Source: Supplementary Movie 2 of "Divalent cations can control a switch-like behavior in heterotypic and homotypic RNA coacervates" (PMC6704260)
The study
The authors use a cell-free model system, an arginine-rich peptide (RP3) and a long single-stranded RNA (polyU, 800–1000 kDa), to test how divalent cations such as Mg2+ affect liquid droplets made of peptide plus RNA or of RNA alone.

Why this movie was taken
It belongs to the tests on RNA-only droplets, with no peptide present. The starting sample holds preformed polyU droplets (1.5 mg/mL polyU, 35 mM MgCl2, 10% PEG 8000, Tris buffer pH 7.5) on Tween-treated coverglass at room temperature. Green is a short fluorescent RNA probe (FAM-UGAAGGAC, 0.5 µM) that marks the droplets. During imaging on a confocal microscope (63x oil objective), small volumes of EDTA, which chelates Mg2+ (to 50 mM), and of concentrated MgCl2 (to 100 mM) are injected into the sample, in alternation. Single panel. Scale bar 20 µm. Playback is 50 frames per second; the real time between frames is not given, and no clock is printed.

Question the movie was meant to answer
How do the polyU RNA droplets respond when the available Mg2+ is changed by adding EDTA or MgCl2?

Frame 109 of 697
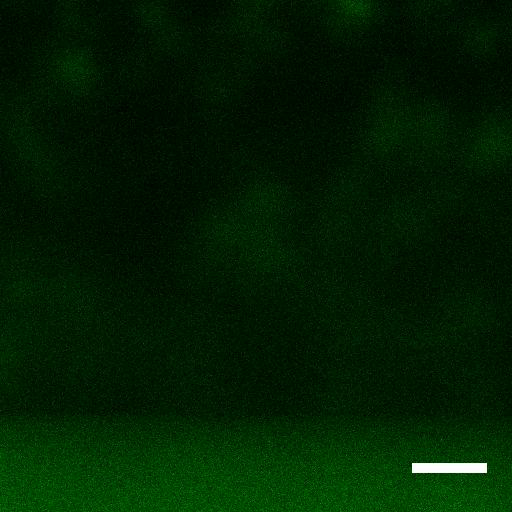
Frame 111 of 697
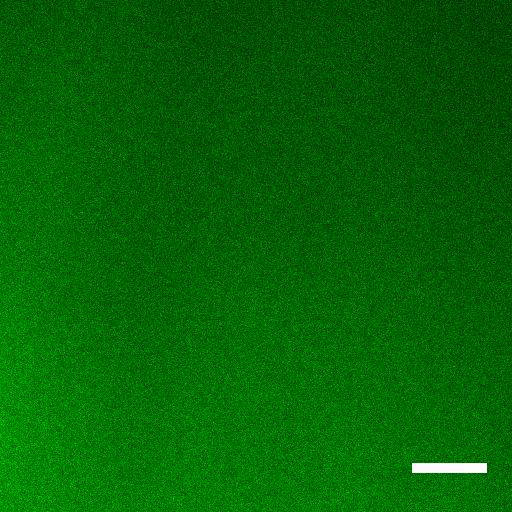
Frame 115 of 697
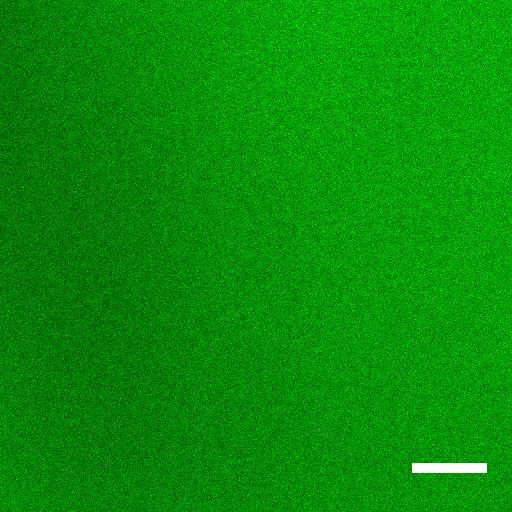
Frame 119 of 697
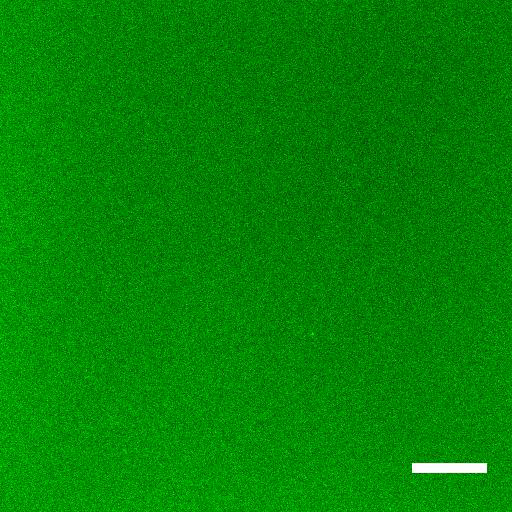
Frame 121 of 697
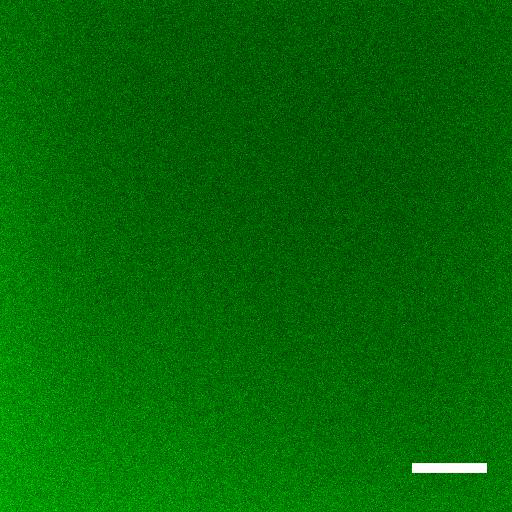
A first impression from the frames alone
Dissolved probe glows brighter than the droplets that held it. Seen: by frames 115-119 the droplet-free fluid is brighter across most of the field than the droplet interiors at frames 1-100, although droplets filled only a small part of the section and the fluid between them was nearly dark. Known: simple release and dilution should lower local brightness, while dense RNA, quenching by neighbouring guanines, and pH can all change FAM emission. Inference: FAM is dimmed inside the Mg2+/polyU phase and relieved on dissolution, or a settled droplet layer released a concentrated sheet of probe, or EDTA stock raised the pH. If quenching contributes, FAM brightness is not a linear measure of partitioning in these droplets.

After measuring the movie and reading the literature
Dissolving RNA droplets flash brighter than intact droplets
In the one magnesium-removal event filmed, the view briefly glows 25-30% brighter than the intact RNA droplets and then fades to a twelfth of droplet brightness; the flash is real in the recorded signal, but the movie cannot tell whether the dye brightened or the laser setting changed.

What caused the flash is untested: lifetime, pH, z-stacks, buffer-only injection and laser records are all missing, and several results below go against dye dimming.

EDTA removes the Mg2+ that holds polyU droplets together. In the single EDTA event filmed, the field does not simply dim. Intact droplets read 118-123 grey levels over 10-12% of the section. The droplet-free field then reaches a mean of 154, which is 1.30 times the early droplets but 1.25 times those just before EDTA, and 96-100% of it exceeds 118 in frames 115-119. Frames 111-113 are mostly below droplet level, so the observation is confirmed in a narrower window.

Several dull causes fail. Nothing saturates. Noise at equal brightness matches, 13.45 in droplets and 13.45-13.77 in the flash, so a sizeable gain or contrast change is unlikely. Droplet brightness is flat from 3 to 6 um diameter, so droplets are not read low by underfilling the section.

The flash is a passing event. Gradients move and reverse, blobs and a front cross frame 109, and the signal falls to 10. This suggests concentrated dissolved material sweeping past. The in-focus layer is too small a source, so material from elsewhere is assumed. Dilution should not beat its own source, so either each dye brightened, the source was richer than the imaged droplets, or illumination changed. Guanine quenching (PMC8982050) and dye dimming in protein condensates (PMC12669041) make the first plausible; another coacervate brightens dyes instead (PMC10904739).

Against dye dimming: the final dissolved state is no brighter than the pre-EDTA section mean, regrown droplets clip at more than twice the original brightness, and Movie 1 shows no flash, though it dissolves peptide droplets with Mg2+. Acidification or extra Mg2+ could explain the first two, but neither was measured (Table S1).

A laser change is nearly as likely. Noise cannot test it, droplets never bleached before, and a roughly field-centred bowl appears after frame 121. Against it, the bowl relaxes and brightness fronts arrive over many scan lines. The shape of the fade does not decide, as its early slope depends on the assumed start.

The paper does not describe the flash. Fig S9b shows only a dark field after EDTA, and Fig 4 is FRAP. Its Methods already warn that quantum yield can bias 'apparent' partitioning. What is left as new is one unexplained transient, of modest interest.

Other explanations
1. Unrecorded rise in excitation (or other acquisition change) near frames 108-109, about 30%. For: matched noise cannot exclude it; regrown droplets are at least twice as bright with background 2.0 against 0.5; droplets never bleached before, yet from frame 121 a nearly fixed bowl with brighter edges appears, vertex moving toward the frame centre, (273,168) at 131, (274,230) at 181, as scan-field bleaching would give. Against: the bowl is about flat by 241 and centre loss falls from 0.149 to about 0.005 per frame; brightness edges at frames 109 and 247 ramp over many scan lines, like fluid arriving; no power change is described for this movie.
2. Concentrated plume with equal brightness per dye, about 20%. For: transient and moving. Against: dilution should not exceed the droplet value unless the source was richer than the imaged droplets or out-of-focus light adds up.
3. pH alone, about 10%. Alkaline EDTA has only about 8% headroom for FAM at pH 7.5 (pKa 6.4 from textbook), unless droplet interiors are acidic. EDTA binding Mg2+ in 10 mM Tris could acidify the final mix (model pH 4.8-4.9 for stocks at pH 7.5-9, 7.0 at 10.5), which could dim the late state; stock pH is not given and bright regrown droplets argue against lasting strong dimming.
4. Probe or fluorescence in the injected stock, or FAM self-quenching in droplets: about 5%, neither testable here.

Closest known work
Nearest, opened: PMC12669041. Fluorescence underestimates condensate concentration over 10-fold (mEGFP) and about 3.6-fold (AF546), quenching suspected, with a similar mismatch noted for FITC-labelled Tau. Same: dye dimmer in the dense phase. Differs: protein condensates at steady state with an independent mass measurement. Left as new: only a transient, cause-unproven flash on EDTA dissolution of RNA-only droplets (1 event).
PMC6704260 (source, opened): reversible dissolution and the quantum-yield caveat; no flash described.
PMC8982050 (opened): fluorescein on single-stranded DNA varies up to 59% with sequence, guanine quenching; no condensates.
PMC10904739 (opened): opposite sign, Cy3/Cy5 quantum yields rise inside R9-ATP coacervates.
PMC10372869 and PMC9706566: not opened, abstracts only; coacervate disassembly by mass spectrometry, and Mg2+-driven polyA condensates.
Nine searches returned no paper on an EDTA-triggered flash above droplet brightness.

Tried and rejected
Saturation: none in the flash. Sizeable gain or contrast change: noise matches; laser power stays untested. Underfilled droplets: flat from 3 to 6 um. Droplet bleaching before EDTA: none. In-focus layer as sole source: 0.24 um slab only. Alkaline EDTA alone: about 8% headroom. Steady bleaching as sole cause of the fade: bowl relaxes and loss slows about 25-fold. Using the fade law to identify the mechanism: withdrawn, since the early slope depends on the assumed origin and the fits in a check do not discriminate. Limits: offset clipped, so total probe cannot be balanced; every second frame only; frame interval unknown.

